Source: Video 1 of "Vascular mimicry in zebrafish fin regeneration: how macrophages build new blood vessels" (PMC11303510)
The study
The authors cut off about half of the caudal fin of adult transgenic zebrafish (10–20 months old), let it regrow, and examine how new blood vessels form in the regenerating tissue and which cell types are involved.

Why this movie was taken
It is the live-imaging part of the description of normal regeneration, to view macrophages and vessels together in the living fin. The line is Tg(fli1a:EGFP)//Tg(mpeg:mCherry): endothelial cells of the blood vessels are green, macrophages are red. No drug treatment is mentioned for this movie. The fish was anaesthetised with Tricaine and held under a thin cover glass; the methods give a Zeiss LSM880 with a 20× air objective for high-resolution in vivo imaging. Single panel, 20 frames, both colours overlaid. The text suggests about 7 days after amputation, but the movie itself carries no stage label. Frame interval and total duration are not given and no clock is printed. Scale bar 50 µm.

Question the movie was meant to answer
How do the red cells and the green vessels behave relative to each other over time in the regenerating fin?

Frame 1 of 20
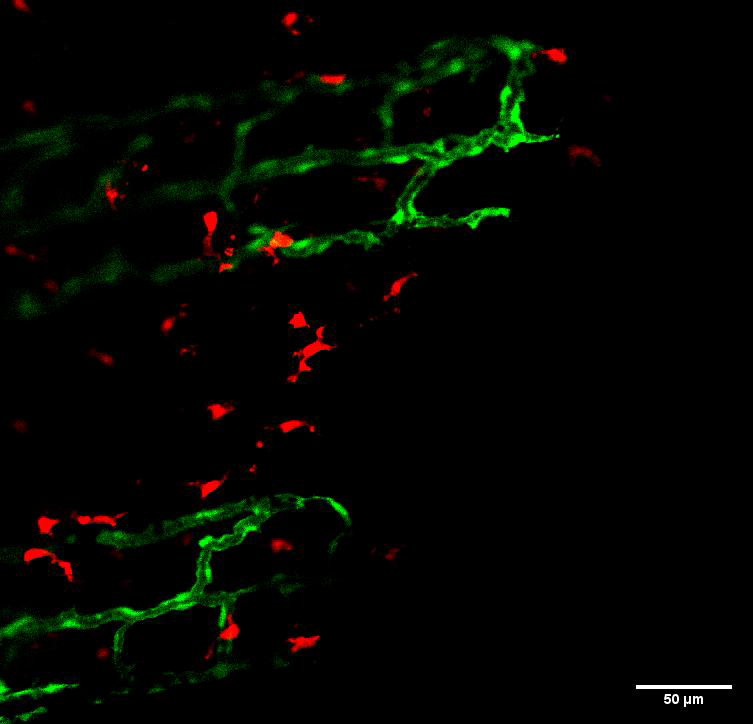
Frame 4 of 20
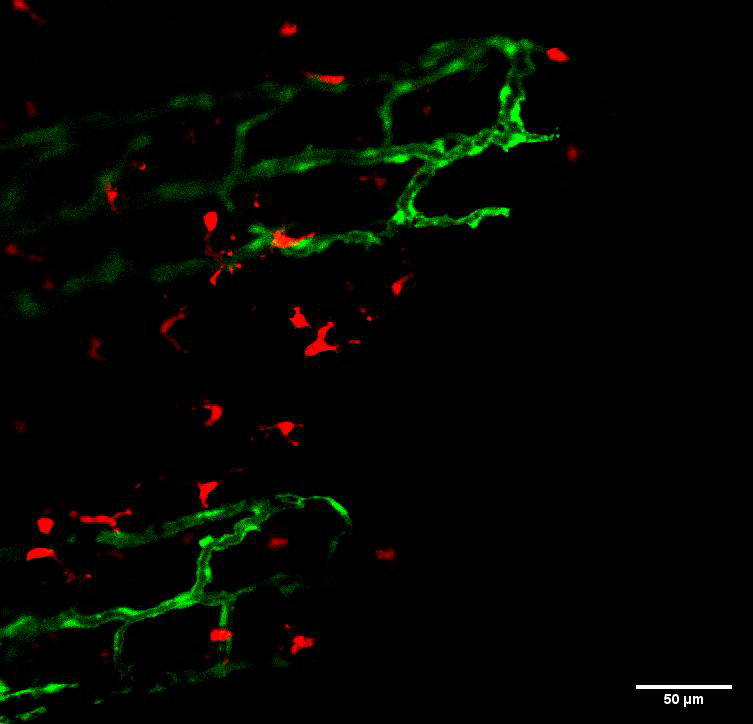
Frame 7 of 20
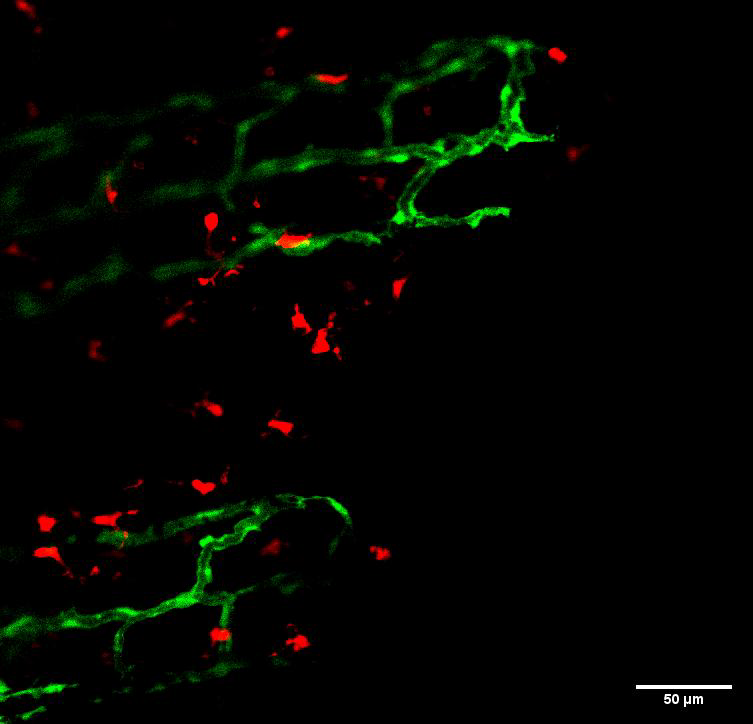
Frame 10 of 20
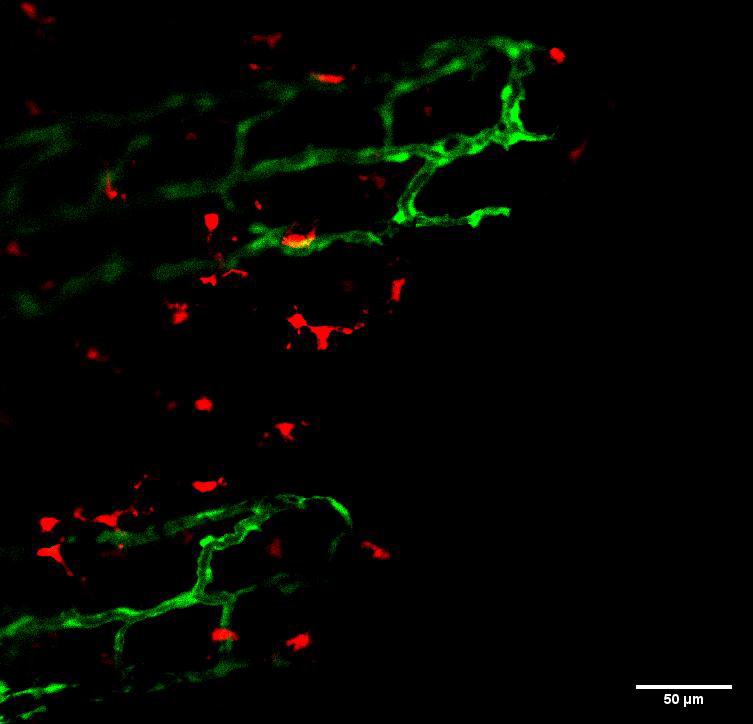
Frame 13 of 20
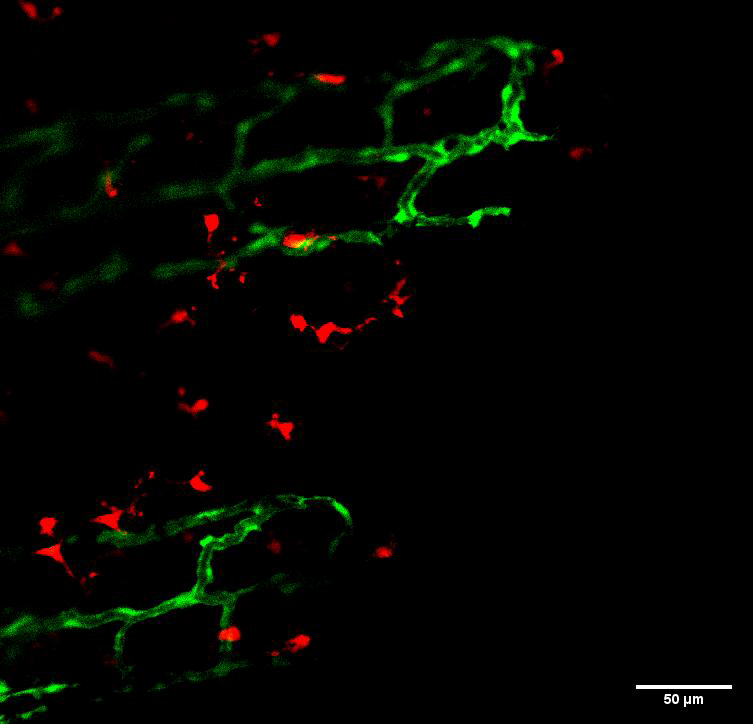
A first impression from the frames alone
A macrophage appears to straddle a weak point in the vessel for the whole movie and becomes more continuous across it. Seen: mpeg:mCherry arms stay at one narrow, weakly EGFP-positive stretch in all frames. A small fork lies below the vessel and a compact cell with a stalk lies above. From about frame 13 the fragments line up, and by frames 18-20 they form a thicker thread, while the compact cell elongates toward the vessel. Inference: one cell may be anchored across a discontinuity, as at a future anastomosis, a pruning or breaking segment, or a gap it is squeezing through. Macrophages have been described at vessel fusion and repair sites in other zebrafish tissues, but no fusion or break is seen here. The weak stretch could simply be vessel leaving the focal plane.

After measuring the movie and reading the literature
Macrophage lies across a dim but continuous vessel
At one site in one regrowing zebrafish fin, what is probably a single immune cell keeps its arms beside or across the same thin stretch of blood vessel for all 20 frames, but no clear break in the vessel is seen there and the cell's thread fades and then returns rather than steadily growing.

No test of depth, flow or junctions is possible with this movie, and there is no second movie, so what follows concerns one cell at one site.

In the regrowing fin, the upper ray's lowest long vessel narrows and dims between a blurred proximal part and a bright distal part. The first reader saw a macrophage holding this place and knitting itself more firmly across it, and wondered whether it was tending a break.

The cell is there. In 20 of 20 frames a compact red body lies above the vessel, small pieces lie at it and a fork lies below. Drift is about one pixel and red does not bleach. The body moves about 1.4 µm while the arms rearrange. Red above and below trade off wherever the dividing line is drawn, which favours one cell, but the link is broken or nearly so in six frames, so two overlapping cells remain possible.

The thickening is half of the story. From frame 9 the link does strengthen, as reported. Before that it had been lost: frame 2 is as continuous as frames 18-20, and over the whole movie there is no significant trend. An arm that fades and re-forms, or leaves and re-enters the focal plane, would do this.

The weak point is not shown to be a break. Green remains present, if low, and the same profile finds a deeper gap about 40 µm away in the same vessel with no macrophage near it. Across the field, macrophages occupy dim dips twice as often as other vessel stretches, but this is within chance (p = 0.11), and 15 of 19 dips are never visited. Staying put is common too: 17 of 33 starting red objects persist. Figure 2c, apparently this same field shown brighter, has the vessel almost unbroken here.

Seen: a long-lived association and moving arms. Inferred: a single perivascular macrophage beside a thin continuous capillary. Untested: contact, anchoring, fusion, pruning and repair.

The source paper describes macrophages contacting vessels, especially at tips, and pictures this site without discussing it; all seven figures were viewed. The nearest opened paper filmed macrophages sitting in gaps and then hugging repairing vessels in zebrafish wounds; others show support of ruptured embryonic vessels and protrusions through vessel walls in mouse skin. Only the adult-fin setting is left as new, in one cell. This is an ordinary instance of a known association.

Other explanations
1. Two or more macrophages overlapping at different depths: about 20%. For: red path broken in frames 9-14. Against: stalk in the other frames and red trade-off at all cuts. Cannot be decided without z.
2. Macrophage anchored across a true break (fusion, pruning or repair): about 6%. For: local narrowing and residence; macrophage occupancy at vessel dips in the whole field is 10% against 5% elsewhere, a direction in its favour. Against: that difference is not beyond shifted-position controls (p = 0.11); 15 of 19 dip segments never have a macrophage and only 2 are held for all 20 frames, and those two may be dips partly made by the red cell's own display. Our own contact site registers on the bright spot (1.35 times local green), not as a dip. The deeper gap in this vessel is macrophage-free; that gap was below this field survey's mask and is counted separately. No vessel change follows red at the left weak stretch (r = -0.15).
3. Cell squeezing through the wall or gap: about 3%; body does not translocate.
4. Display or compression: block artefacts surround red objects and green at the bright spot falls when red rises (r = -0.47). This may contribute to the apparent weakness but does not create the red cell.
Long residence is not special: 17 of 33 red objects of frame 1 are occupied in all 20 frames.

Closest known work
NEAREST: PMC6028026 (opened): zebrafish and mouse wounds; macrophages first sit in the gap between damaged vessel tips, then wrap and 'hug' the repairing vessel until patency returns. Same: mpeg:mCherry macrophage held at a fli:GFP vessel. Different: larval laser wound with a proven gap. Left as new here: only the setting (adult fin, mid-vessel site), in one cell.
PMC5493593 (opened): macrophages support endothelial cells at hypoxia-induced ruptures until reconnection, and contact unstable vessels just before regression; cites Fantin 2010 on anastomosis (not opened). Different: embryos, with rupture or regression seen.
PMC4961461 (opened): mouse skin perivascular macrophages with protrusions that reach through the endothelium, shown with tracers; resembles the fixed position with moving arms, but lumen entry is untested here.
PMC11303510 (source, opened): macrophage-endothelial contact in this same fin.

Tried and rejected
Steady gain in continuity: rejected at four smoothing levels, though the rise from frame 9 is real. Preference for weak stretches: not shown in the field (10% against 5% occupancy, p = 0.11, 1,000 random shifts); the deepest gap of this vessel is empty, and the green profile does detect that gap. Vessel responding to red: none at the left weak stretch; the negative relation at the bright spot (r = -0.47) may be display. Red trade-off as proof of one cell: it holds at six cut lines, but supports rather than proves it. Drift and bleaching as the cause: rejected. Large focus change: not shown (sharpness 10.4 to 9.3). Two searches for chaperones of anastomosis and bridging of broken vessels gave no closer open paper.

